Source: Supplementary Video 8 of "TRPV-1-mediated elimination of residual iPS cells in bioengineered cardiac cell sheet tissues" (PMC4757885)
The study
The authors differentiate human induced pluripotent stem (iPS) cells into cardiac cells (a mix including cardiomyocytes and fibroblasts) to make cell sheets for regenerative medicine. They test how a period of culture at 42 °C, and drugs that activate the heat-sensitive channel TRPV-1, affect undifferentiated iPS cells and the iPS cell-derived cardiac cells.

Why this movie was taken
It shows a cardiac cell sheet preparation given a transient heat treatment. After differentiation, cells were plated on temperature-responsive culture dishes in DMEM with 10% FBS and kept at 37 °C from day 0 to 1, at 42 °C from day 1 to 3, and at 37 °C again from day 3 to 4. A companion movie shows a preparation kept at 37 °C for all 4 days. This is a single panel of transmitted-light microscopy with no fluorescent marker, so cell types are not distinguished by colour. Original magnification ×10; no scale bar, clock or frame interval is given.

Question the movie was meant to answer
What movement, if any, does the cell layer show after this heat treatment, and how is it distributed in space and time?

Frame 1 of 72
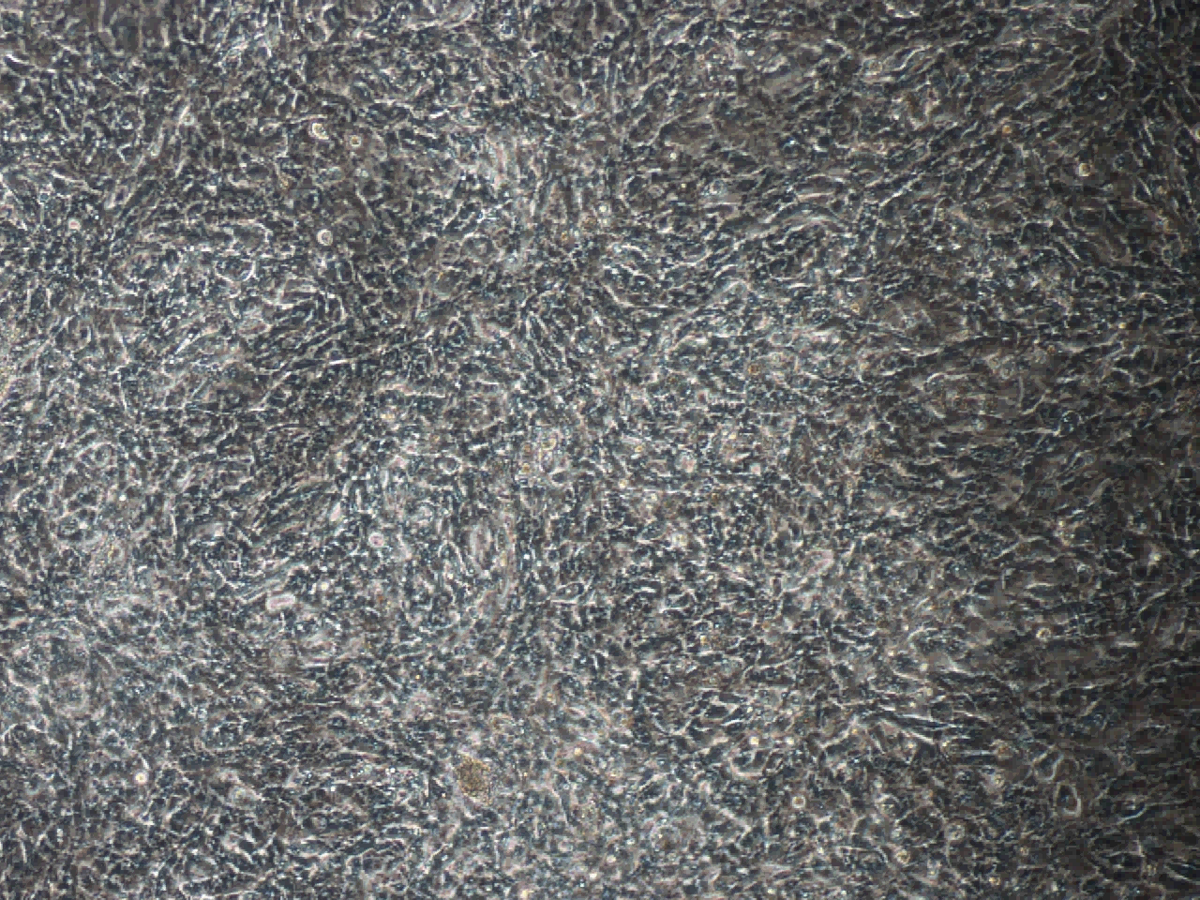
The cardiac cells have formed a continuous, crowded layer that is still attached to the dish after two days at 42 °C and a day of recovery at 37 °C. Cell borders and processes, made visible by refraction, fill the field with no open gaps. Elongated cells lie in locally aligned, curving streams between more cobbled patches, so order is local rather than sheet-wide. The few rounded, refractile bodies are probably dying or loosely attached cells; there is no sign of wholesale detachment, although cells already washed away would not be seen.

In such cultures generally, cardiomyocytes depolarise spontaneously, calcium enters and triggers further release from internal stores, and sarcomeres shorten. Gap junctions pass the excitation between neighbours, while fibroblasts supply matrix and are tugged passively. Shape alone cannot tell the two cell types apart here. The temperature-responsive surface holds cells at 37 °C and lets a sheet lift off on cooling.

The test is whether cardiomyocytes that went through the heat still contract, and whether they do so as one coupled tissue or as separate patches. One still frame cannot show beating; that needs repeated, reversible displacement, distinguishable from slow crawling or a shift of the whole field.

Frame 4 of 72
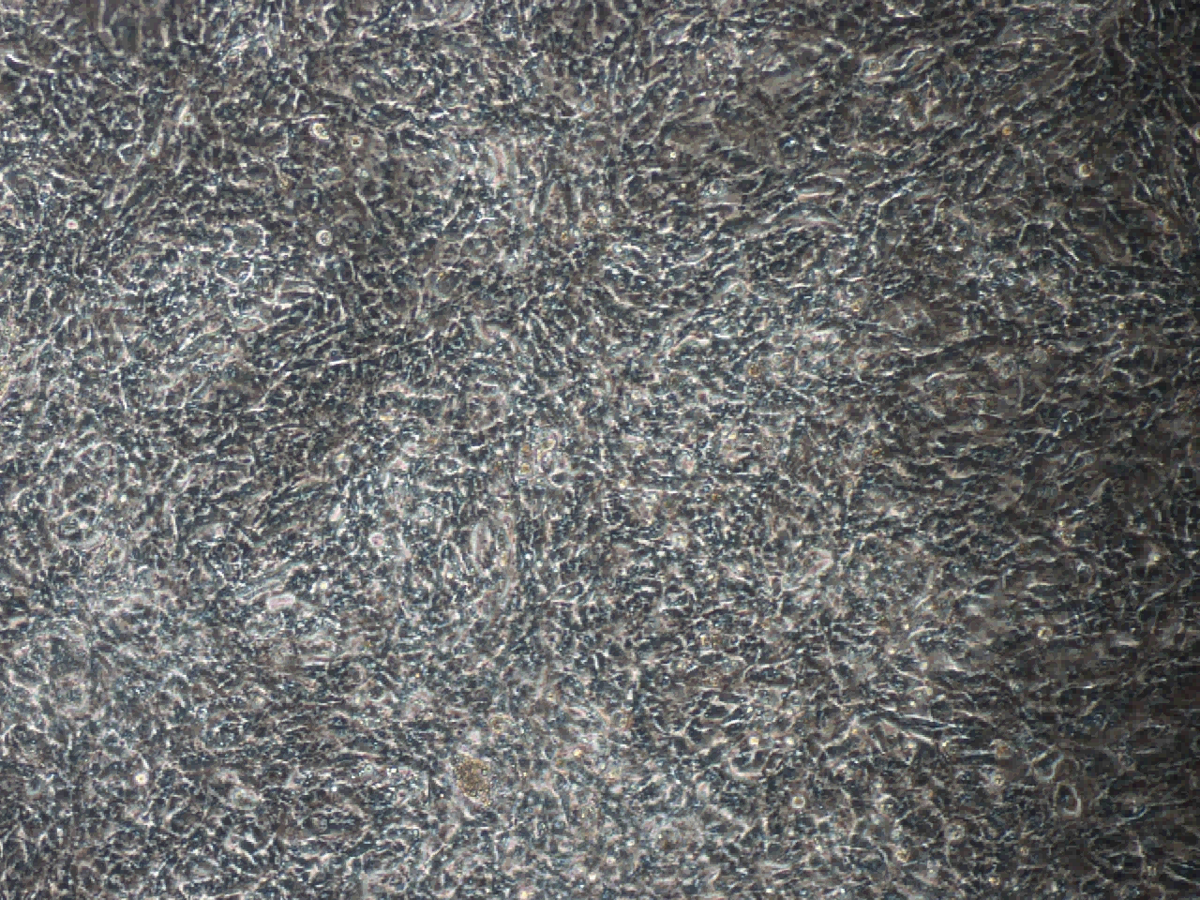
The cardiomyocytes contract in this interval: after two still frames, several groups of cells across the layer draw together by frame 4. In a patch beside the lower of the two rounded cells, cells are pulled away from it toward a common centre, by up to about a sixth of a rounded cell's diameter. Farther in, the central stream and the tissue beyond it move toward each other, meeting near the small rounded cell, which hardly moves. Another group draws together on the dimmer side of the sheet.

About a fifth of the layer shifts clearly, in opposing directions that cancel, so the dish has not moved and the cells are shortening against anchored neighbours. Calcium has probably entered and been released from stores, letting sarcomeres pull, while tissue between the contracting groups, perhaps fibroblasts or weaker cardiomyocytes, is stretched. That separate groups move together suggests gap-junction coupling, though independent pacemakers in step by chance are not excluded. Whether the pull reverses, as a beat should, must now be seen.

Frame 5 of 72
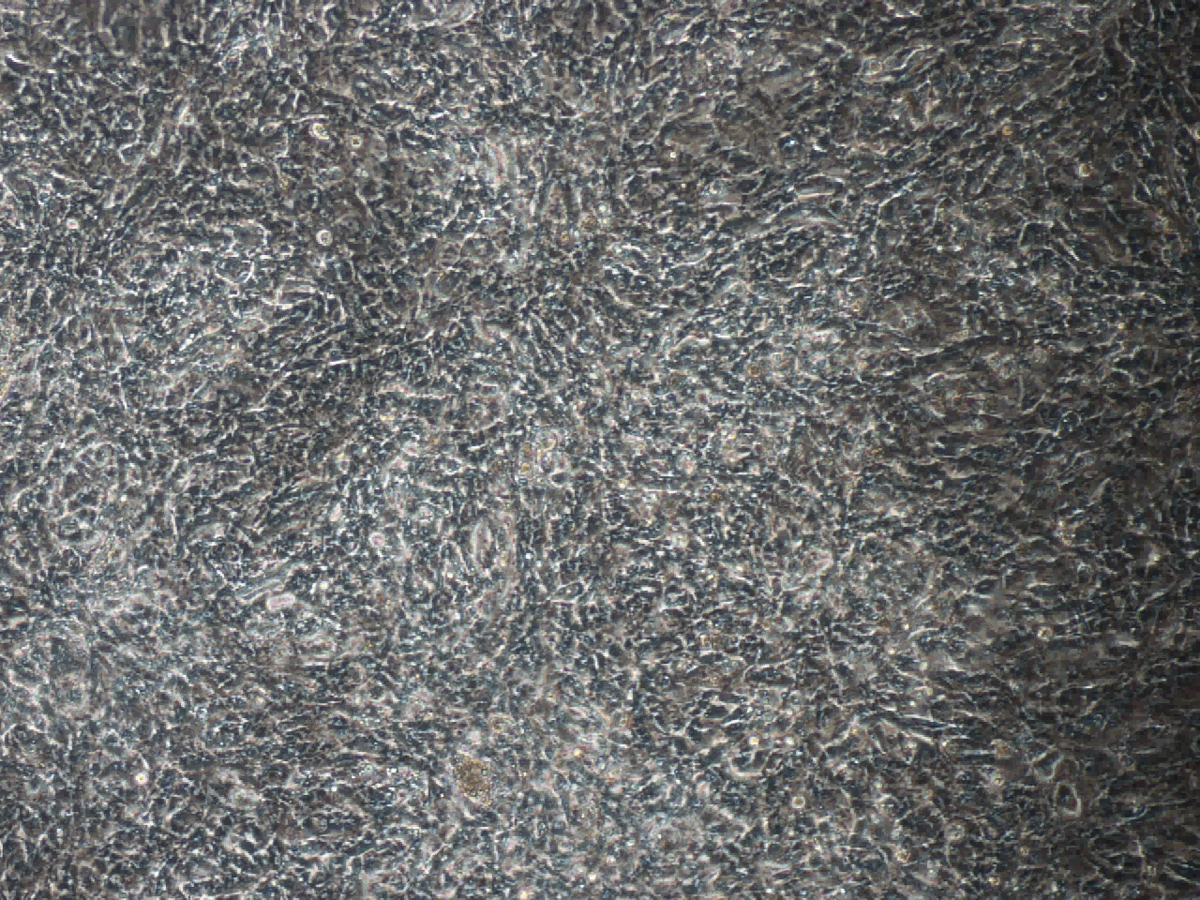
The cardiomyocytes are still contracted in this frame, but the first have begun to let go. The cells keep the inward-drawn arrangement of frame 4, with the central stream and the tissue beyond it still pulled together near the small rounded cell. The left of the sheet has already given back roughly a quarter of its displacement, whereas the dimmer right side holds almost all of it.

This graded release fits cells on the left having been activated slightly earlier, so that their calcium is pumped back into stores and their crossbridges detach first. Faster calcium clearance or stiffer neighbours on the left could give the same gradient, because mechanical order need not follow electrical order: in other human iPS cell-derived cardiomyocyte sheets, contraction began at several sites although excitation spread in one direction (PMC7511828).

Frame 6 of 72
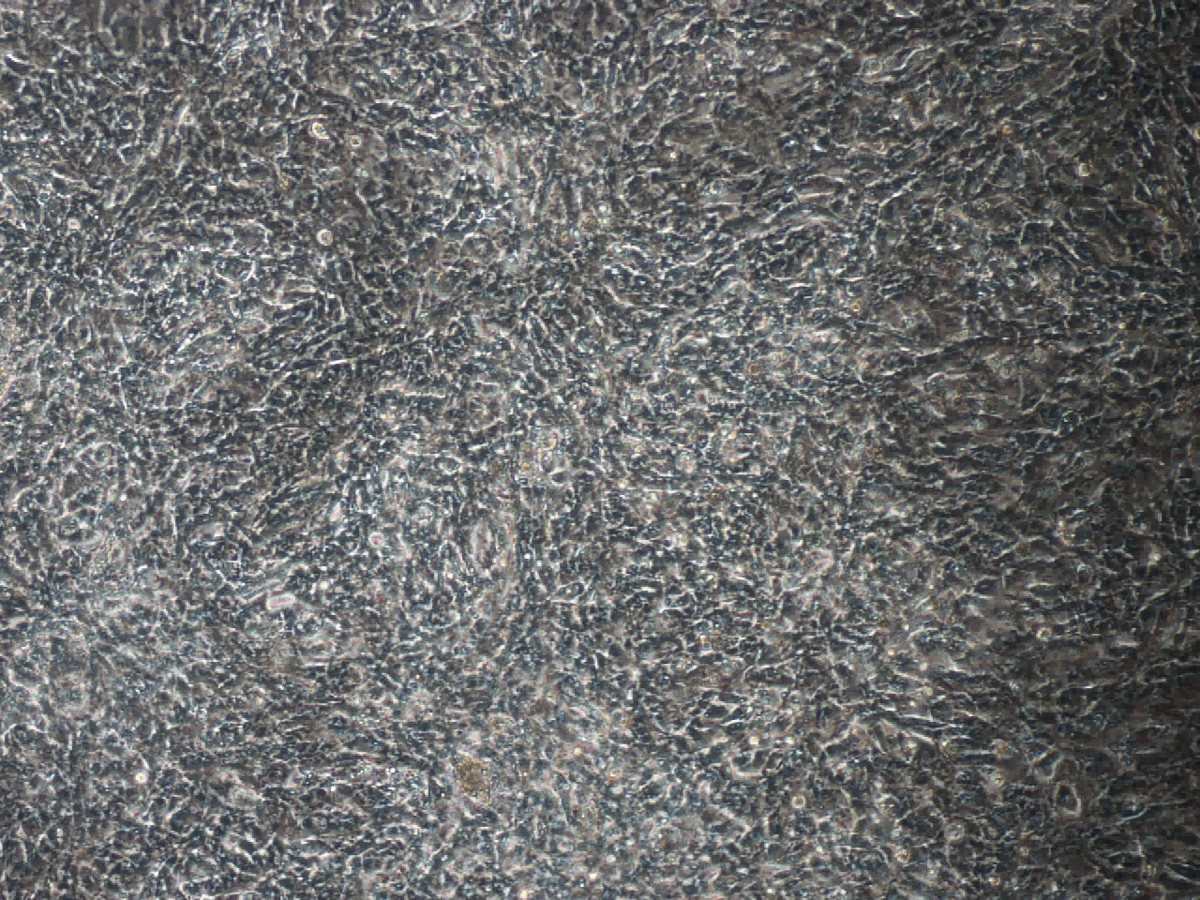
The cardiomyocytes relax over this step, and the stretched tissue slides back toward its starting position. The patch beside the lower rounded cell, the central stream and the group on the dimmer side all lose most of their inward displacement, leaving about a fifth of it. The movement has reversed along the path it came, which identifies it as a beat rather than crawling or a tearing sheet.

Relaxation follows as calcium is returned to stores and expelled from the cell; tension stored in adhesions, matrix and passive neighbours probably helps to pull the cells out again. The movement is spread over about three frames. Single human iPS cell-derived cardiomyocytes elsewhere took roughly a few tenths of a second each to contract and to relax (PMC3984432), so the frame interval here is probably longer than that of ordinary video.

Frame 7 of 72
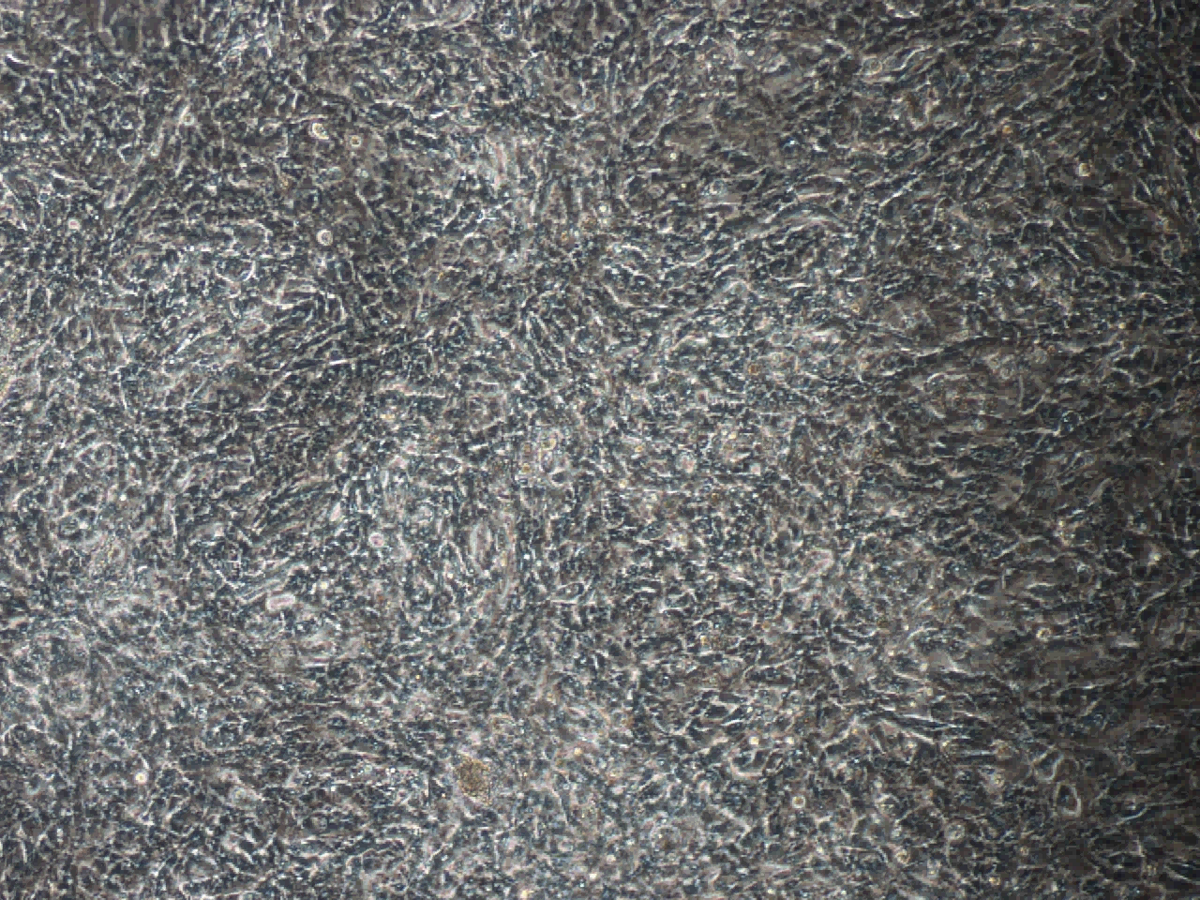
The layer finishes relaxing, and the cells are back at their resting places. The small remaining pull beside the lower rounded cell and in the tissue facing the central stream has all but gone, with no cells left drawn in and no net drift of the sheet.

A complete return means that the cardiomyocytes shortened and lengthened elastically without slipping on the dish: adhesions and cell contacts took the load and restored the original spacing. It also argues against a contracture, in which poorly cleared calcium would keep sarcomeres engaged, as could follow heat damage to calcium pumps. The first beat has thus run its course in about four frames, and the sheet enters a resting phase whose length will show whether beating is regular.

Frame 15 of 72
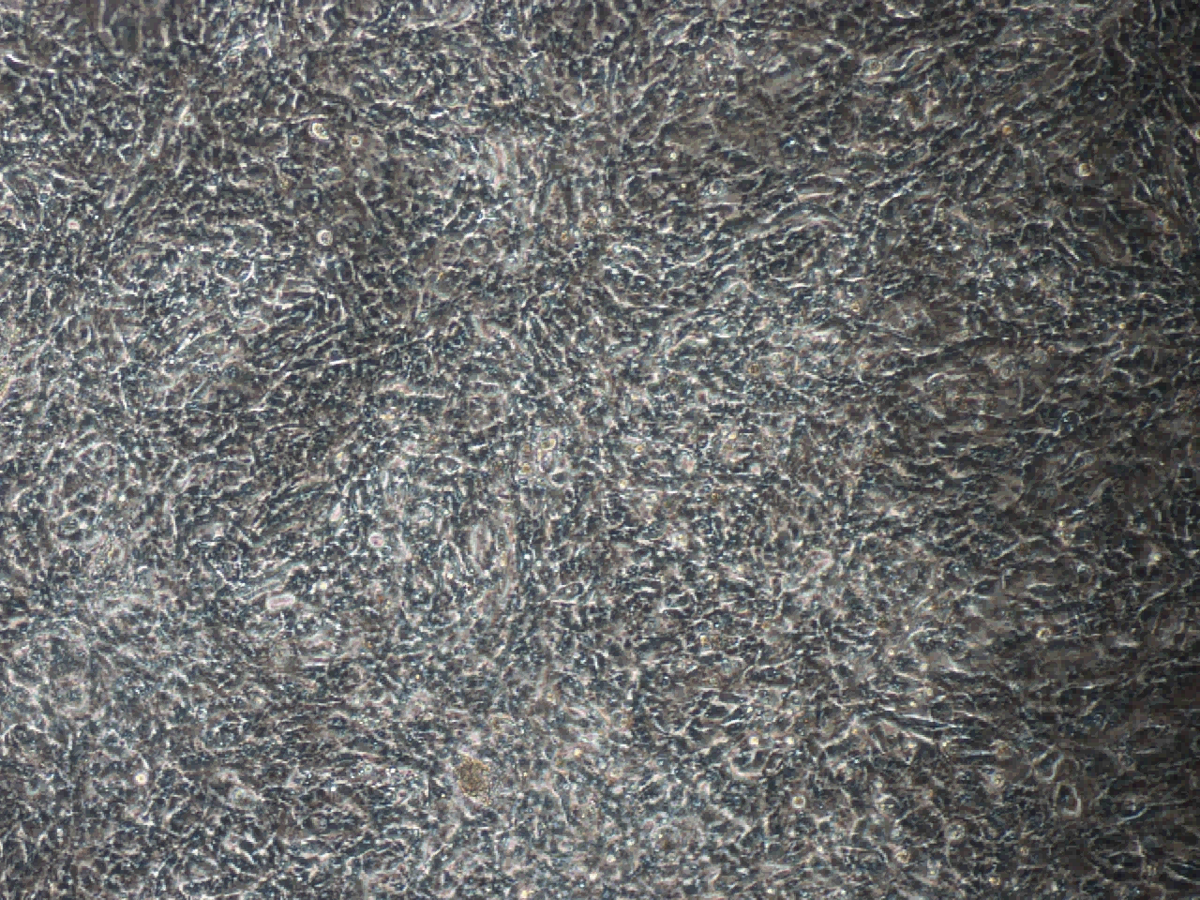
The cardiomyocytes rest through most of this interval and then start another contraction in the last frame. From about frame 8 to frame 14 the cells are motionless. At frame 15 the patch beside the lower rounded cell begins drawing in again, toward the same centre as in the first beat, and the tissue facing the central stream starts to move as well, while the dimmer right side has barely begun.

The quiet stretch is mechanical diastole: calcium is low, sarcomeres are relaxed, and pacemaking cells are probably depolarising slowly toward threshold. The early start on the left, which also let go first in the previous beat, suggests that activation reaches this side first and spreads through gap junctions. The lag is less than a frame, however, and differences in how quickly local cells develop force could mimic it.

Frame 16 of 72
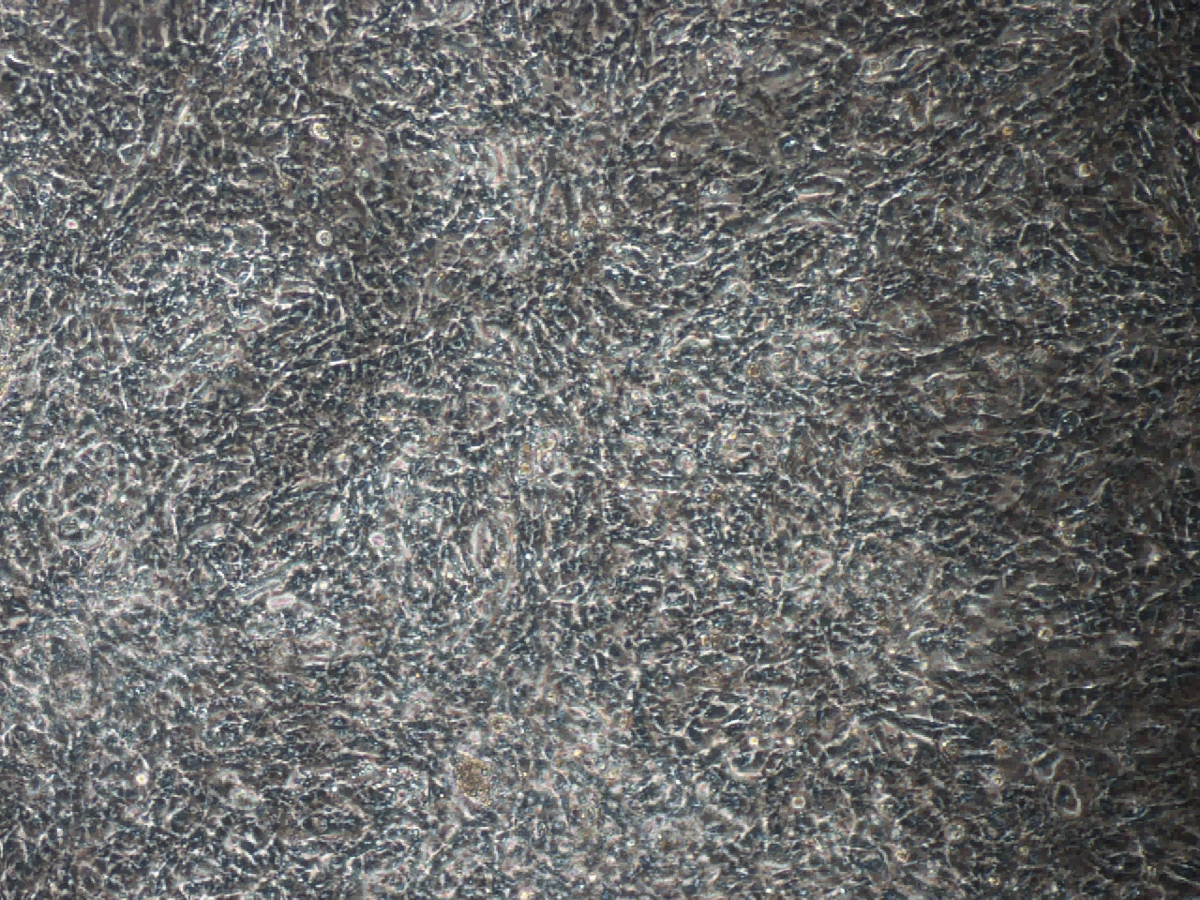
The contraction that began on the left now involves the whole field. Cells beside the lower rounded cell are pulled away from it by about a sixth of its diameter, the lower rounded cell itself is tugged slightly the same way, and the central stream and facing tissue close on the small rounded cell. The group on the dimmer side is now also drawing together. The pattern is nearly the same as in the first beat, cell group by cell group.

A repeated, reversible pull on the same neighbours is what beating requires. The fixed pattern suggests that it is set by where the cardiomyocytes lie, how their fibres run and how firmly each group is anchored. The nearly simultaneous action of separated groups makes coupling through the intervening cells more likely than chance. Rounded, loosely attached cells move little and are poor guides to contraction.

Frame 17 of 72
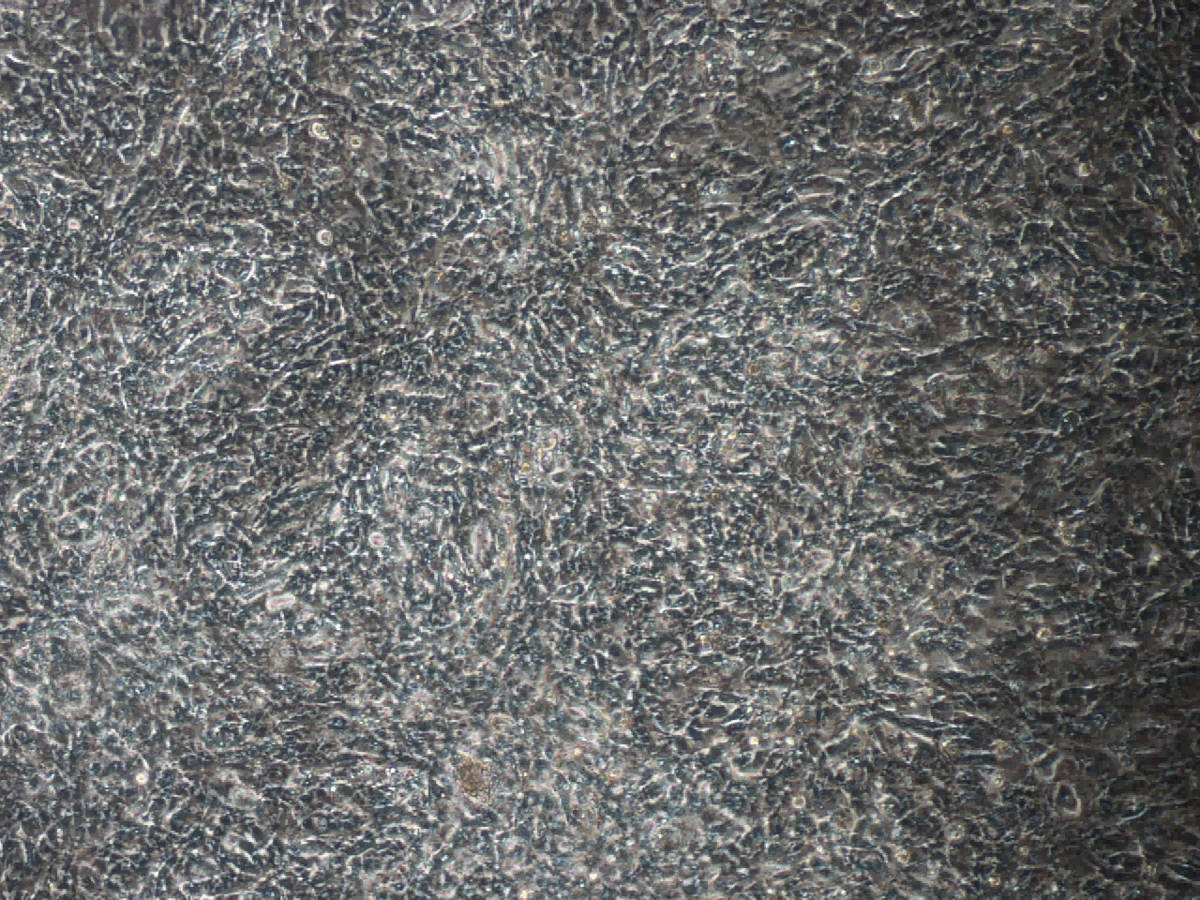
The cardiomyocytes relax across the sheet. The cells beside the lower rounded cell slide back toward it, the central stream and facing tissue separate again, and only about an eighth of the contracted displacement is left anywhere. Sharper borders appear as the cells return.

This second release follows the same path as the first, so the muscle is cycling between a shortened and a resting state rather than ratcheting inward. Most relaxation falls within a single frame step, and left and right release to a similar extent, so whatever lag separates them is short compared with the frame interval. Effective relaxation shows that, in these heat-treated cells, calcium removal and crossbridge detachment still work well enough to empty the contraction before the next one.

